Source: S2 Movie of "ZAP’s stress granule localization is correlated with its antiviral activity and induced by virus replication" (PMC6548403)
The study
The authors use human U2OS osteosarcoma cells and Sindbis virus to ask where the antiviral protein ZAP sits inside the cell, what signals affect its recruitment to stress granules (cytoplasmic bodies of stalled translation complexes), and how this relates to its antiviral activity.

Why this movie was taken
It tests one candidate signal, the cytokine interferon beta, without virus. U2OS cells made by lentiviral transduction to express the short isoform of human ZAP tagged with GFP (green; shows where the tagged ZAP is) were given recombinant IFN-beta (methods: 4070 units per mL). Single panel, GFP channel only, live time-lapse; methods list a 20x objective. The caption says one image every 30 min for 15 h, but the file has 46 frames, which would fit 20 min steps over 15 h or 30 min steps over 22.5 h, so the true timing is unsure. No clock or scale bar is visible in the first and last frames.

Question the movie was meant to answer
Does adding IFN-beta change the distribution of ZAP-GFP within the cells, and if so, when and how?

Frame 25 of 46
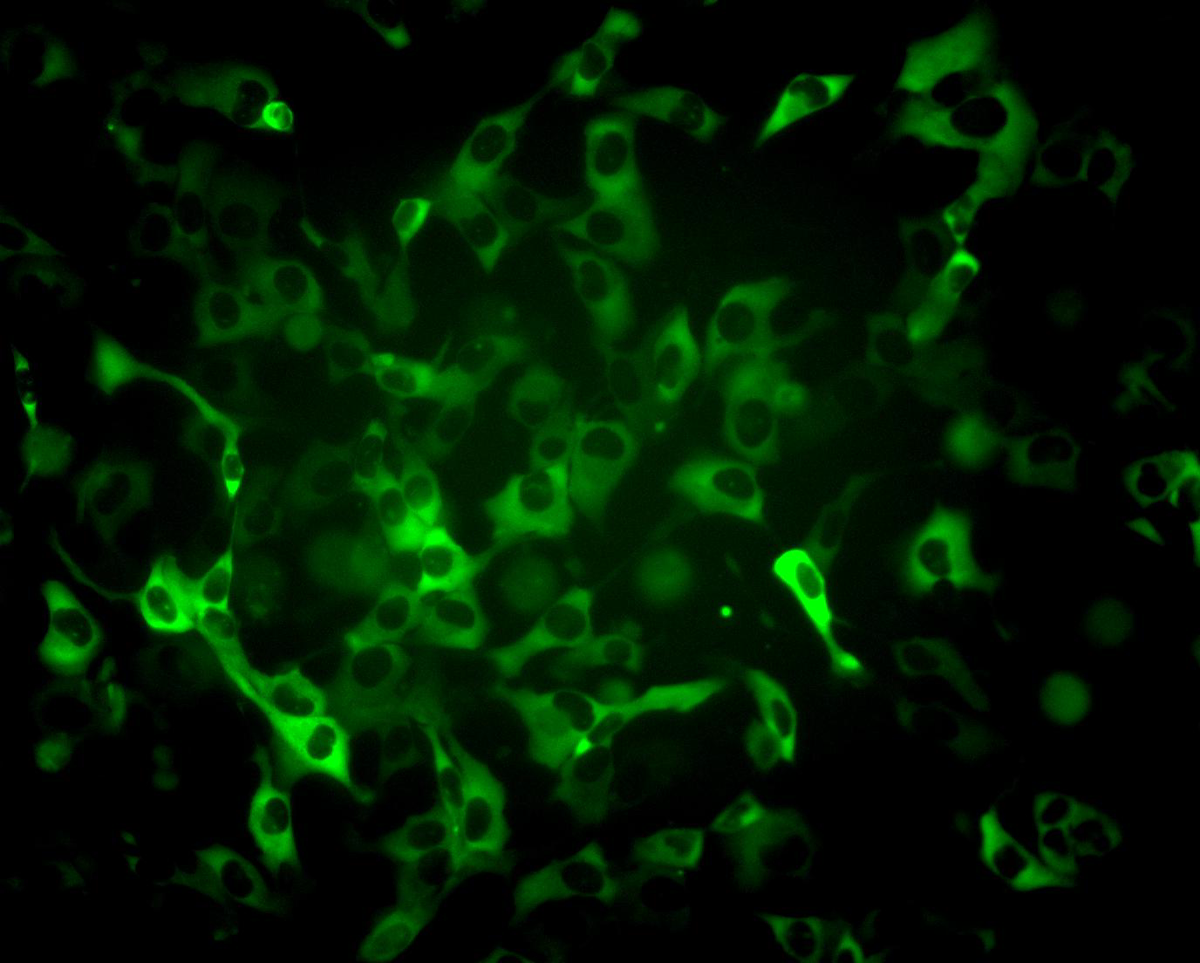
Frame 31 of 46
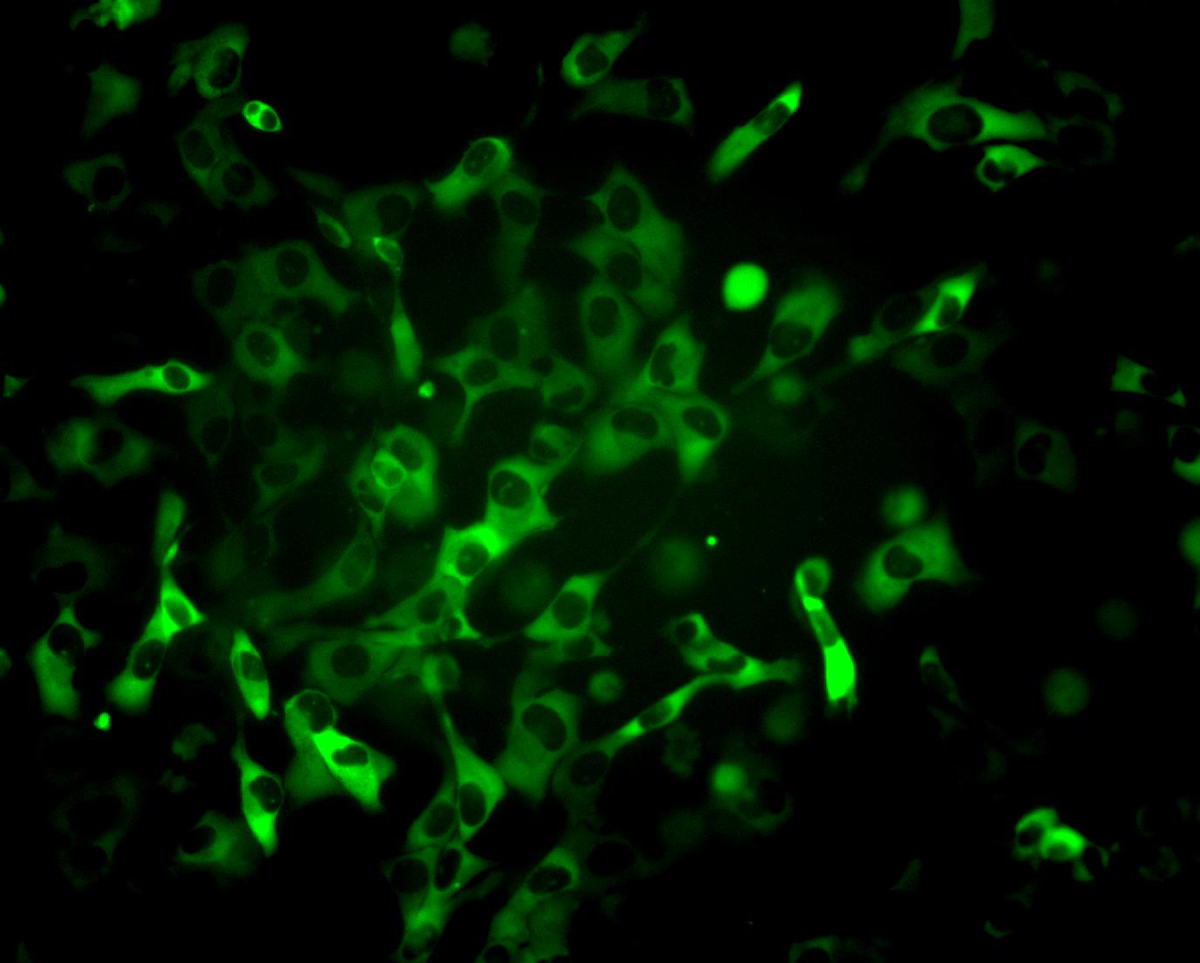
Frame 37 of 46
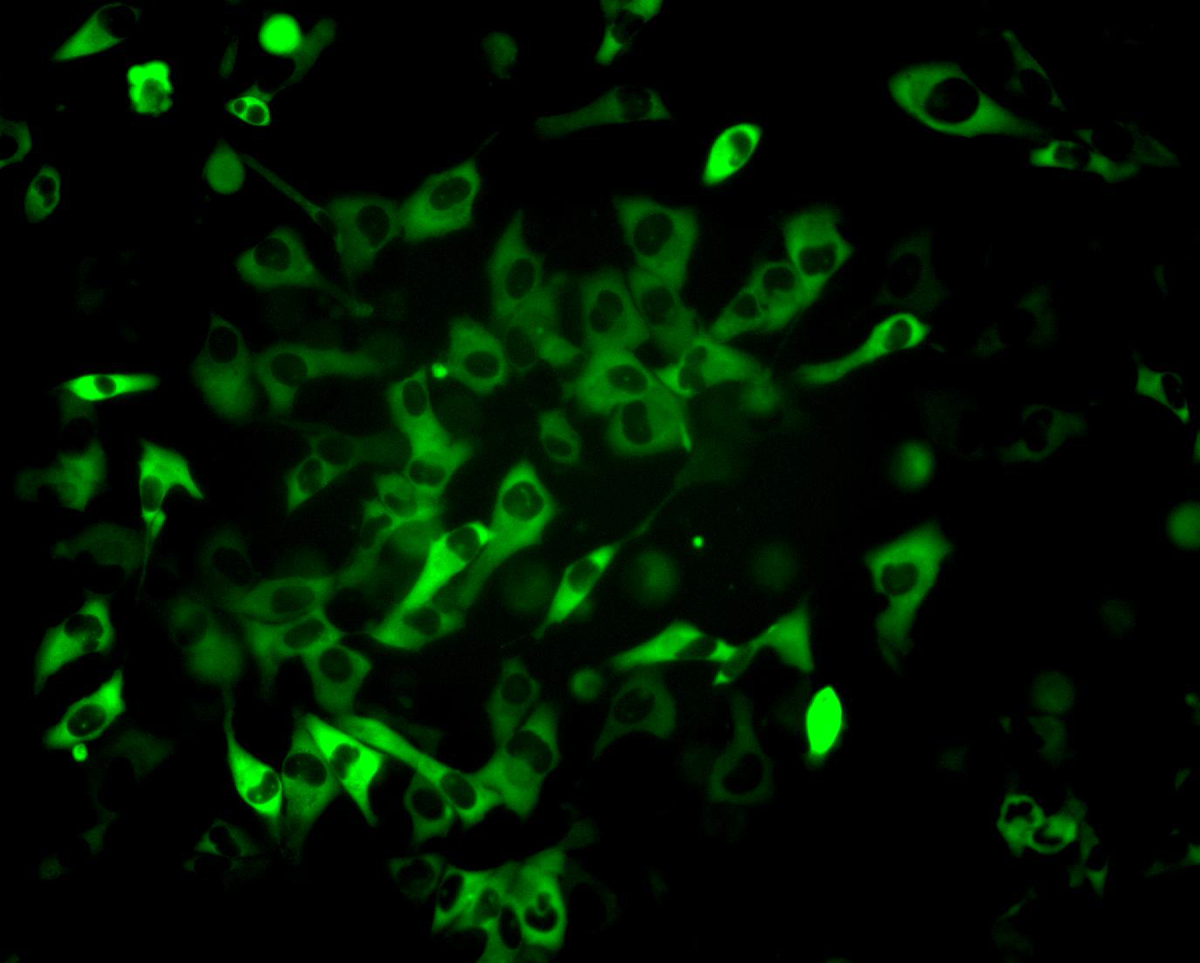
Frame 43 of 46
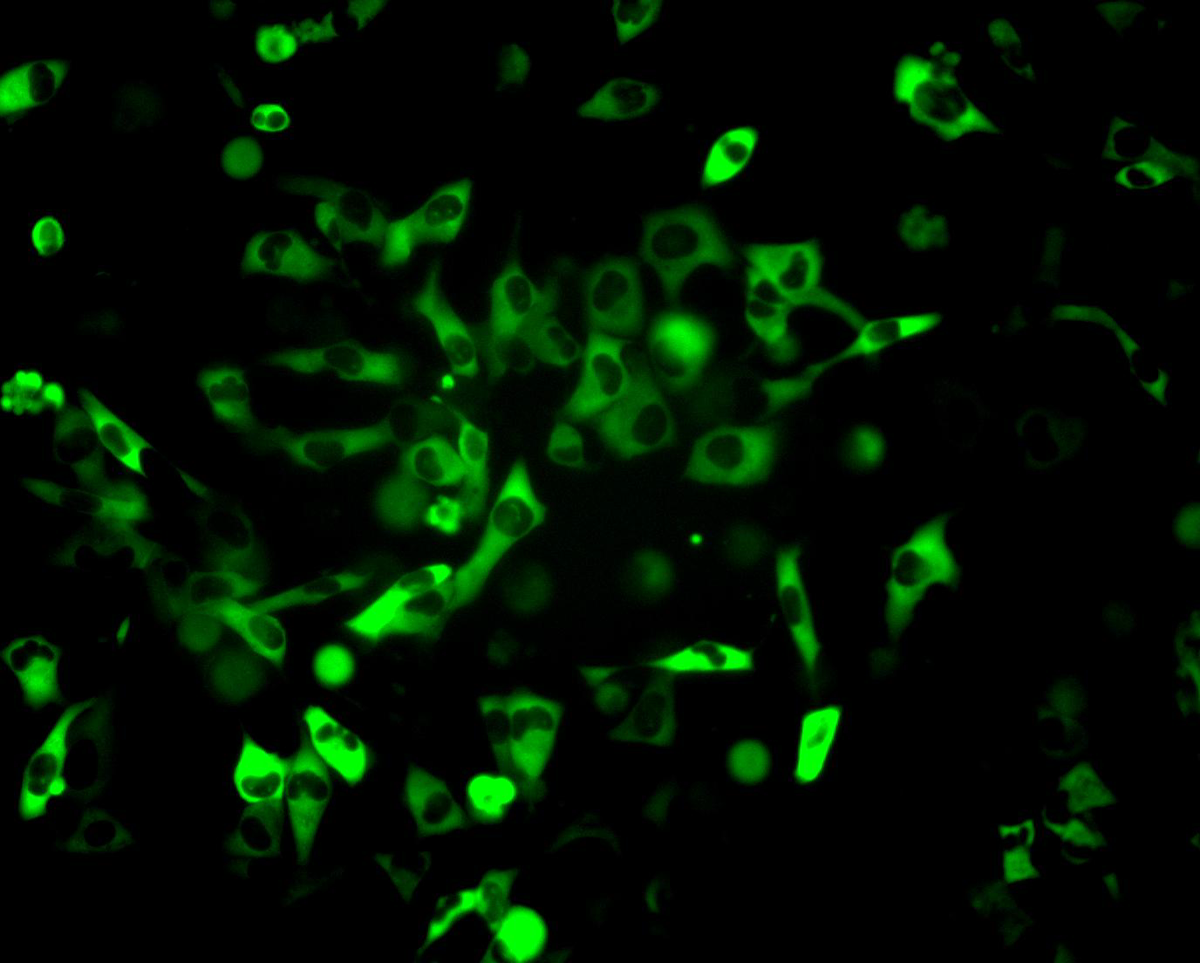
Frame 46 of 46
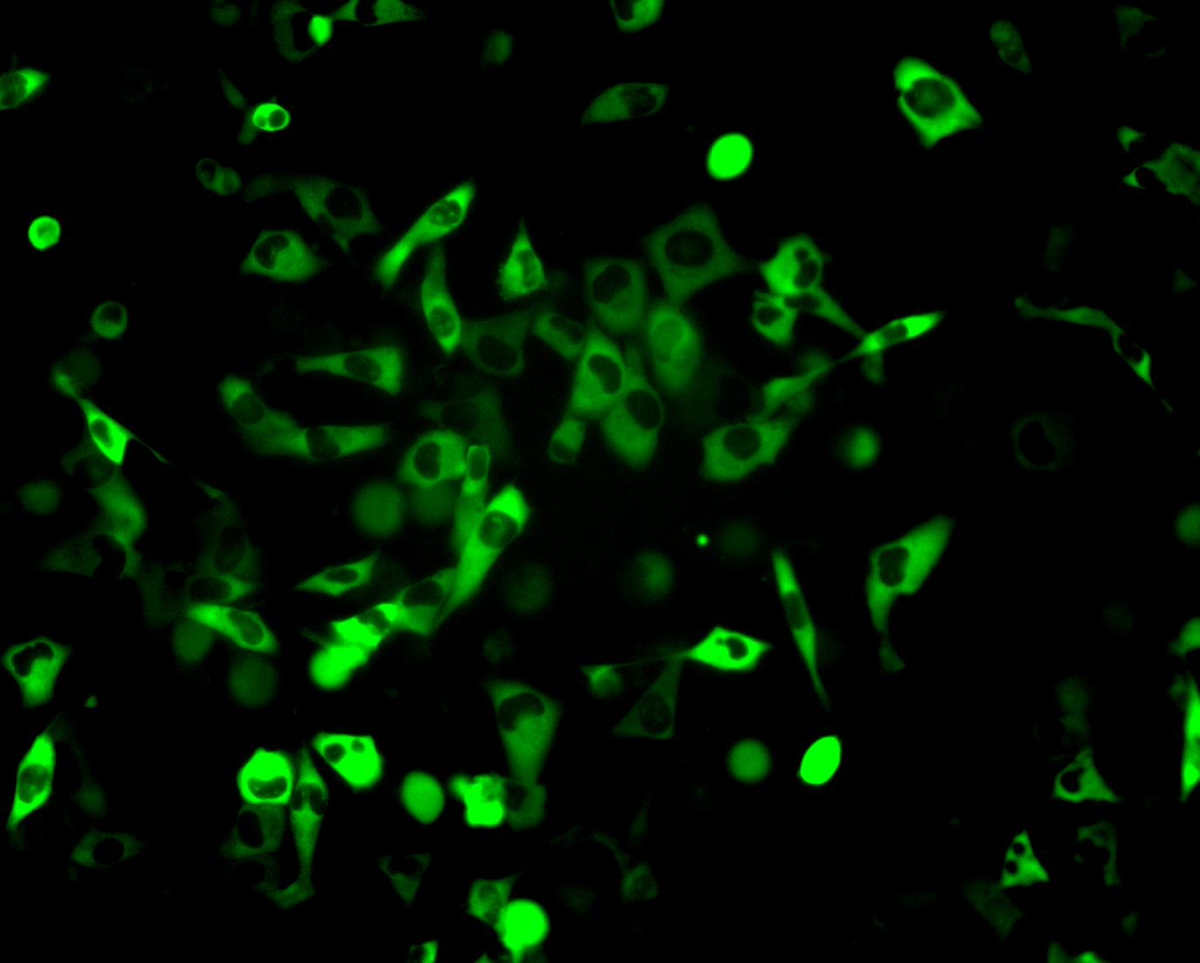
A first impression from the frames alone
An apparently nucleus-free cytoplasmic fragment keeps moving in one direction after it is shed. Seen: a thin tether links two separating cells (frames 35-38). At frame 39 a small, bright, ZAP-GFP-filled fragment lies free of its likely parent. Through frames 40, 42, 43, 44 and 46 it moves steadily away, by roughly two to three nuclear lengths by eye. It stays slender and finally dims, while a round ball nearby barely moves, so stage drift is unlikely. Known: anucleate cytoplasts can crawl, and beads of cytoplasm can travel along membrane tethers. Inference: either the fragment crawls by itself, or the lower-left cell reels it in along a tether too thin to see. The second would pass soluble ZAP between cells. Notes 7 and 8 recorded the tether and the shedding but not this travel.

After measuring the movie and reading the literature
Shed cell fragment is probably reeled along thread
In one event, a small piece of cytoplasm left when two cells pulled apart travelled in a nearly straight line toward the lower cell, more likely because the thread between them was shortening than because the piece crawled by itself, though this was not tested directly.

The tests that would settle this, a membrane, actin or DNA label, faster frames or an untreated control, cannot be run here, and a search for a complete thread came out negative in 6 of 6 frames. What follows rests on one fragment in one movie.

When touching cells crawl apart they often draw out a thin thread. Here a bright body remains on such a thread and keeps moving after the upper cell lets go. From frame 39 to 44 it travels 107 pixels, with 6 of 6 positions within 2.2 pixels of a line. In 5 of 5 steps it heads within 17 degrees of the lower cell's tail. Drift is excluded. The ending is less certain: no separate body is seen at 45, and the spot at 46 is linked by inference.

Its history suggests the cause. The body is a side bud on the upper cell at 31-36, then a spindle joined to the thread at 37-38. At 39 the upper cell's rear is clean, while a faint line leads from the body's lower end, measurable at 39 and 40 but not at 41-43. The thread swings from 6 to 16 degrees, and the body then travels at 18 degrees. A smaller bead had moved 10 pixels the same way. A tail elsewhere looked severed at 27-28 but was joined at 29 and drawn in at 30. A gap in this movie, where about half the local pixels are clipped, therefore does not prove detachment. I favour a shortening thread or process carrying a swelling, the first reader's reeling alternative, at about 60%.

One finding goes against this. A compact piece shed at frames 15-16 also moved, by about 100 pixels up to frame 30, with no thread seen. Shed pieces can therefore be displaced in other ways, such as by an unseen cell. Its path was uneven, unlike this one. I had first called that piece fixed debris; it is nearly still only after frame 33. Self-driven crawling is possible but less likely, at about 15%.

Seen: a body that begins joined to a thread and then moves along its direction. Untested: what pulls it, which cell it came from, whether it lacks DNA, and whether it delivers ZAP. The separate spot at 46 counts against completed uptake.

The paper uses the movie only for IFN-beta not inducing ZAP relocation, and the six figures viewed do not show it. The nearest opened report describes motile blebbisomes; swellings on fibres and nanotubes are also described. Only this single instance is new, and nothing links it to interferon.

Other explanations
Carried passively by an unseen or dim cell, or by local contacts (about 22%). For: a compact piece shed at frames 15-16 shows steps of 23 px (17-18), 28 px (28-29) and 25 px (29-30), net about 100 px over frames 16-30, with no thread seen (identity at 29-30 is by threshold linking); very dim cells exist and there is no transmitted light. Against: that path is uneven and wandering, whereas this one is straight along the earlier thread. || Self-propelled anucleate fragment (about 15%). For: persistent motion, no complete thread seen, known precedent. Against: begins joined to a thread, follows its axis in 5 of 5 steps, pointed ends, no visible lamellipodium or blebs; the frame interval is too long to exclude these. || Stage drift (under 1%): rejected. Local fluid flow (about 2%): not directly measured. || Transfer of ZAP to another cell: untested; the fragment may touch a cell process at 45, but a separate spot is present at 46, which counts against completed uptake.

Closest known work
Nearest: PMC11906356 (opened, passages), blebbisomes: anucleate vesicles averaging 10 um, up to 20 um, released by motile cells and motile independently. Same: shed large piece that moves. Differs: they bleb continuously; here a spindle follows a former thread, and independence is unproven. PMC7617726 (opened, passages): migrasomes swell on retraction fibres and may be taken up by other cells. Same: swelling on a fibre left by separation. Differs: this piece is much larger and travels. PMC6334941 (opened, passages): bulges on nanotubes around enclosed cargo, with a theory of cargo mobility. PMC6222982 (opened, passage): nanotubes retract and are elastic. PMC13237313 (opened, passages): nanotube formation by cell dislodgement. PMC7500557 (opened, passages): cites enucleated cells migrating in 1D and 2D. What is left as new is only this single instance in U2OS ZAP-GFP cells; no new mechanism is shown.

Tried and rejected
Stage drift: rejected. Complete thread at 39-44: sought along fans of lines, no peak at the expected angle in 6 of 6 frames; insensitive because about half the local pixels are clipped to zero. Signal in the longer corridor at frames 42 and 44 comes from a separate bead and a cell, so it is not used as thread evidence. My earlier use of the bright spot as fixed debris and my description of its earlier movement as modest were wrong and are withdrawn. The automatic search returned mostly whole cells or parts of cells on inspection, so its ranking of this fragment is withdrawn. Automatic nucleus measurement failed. Census of shed pieces is by eye and incomplete: this fragment (moves on a straight line), a compact piece from frame 15 (moves, uneven path), a cell tail at 27-28 (only seemed detached), and a bead pinched from the lower cell's tail at 42 (gone at 43).

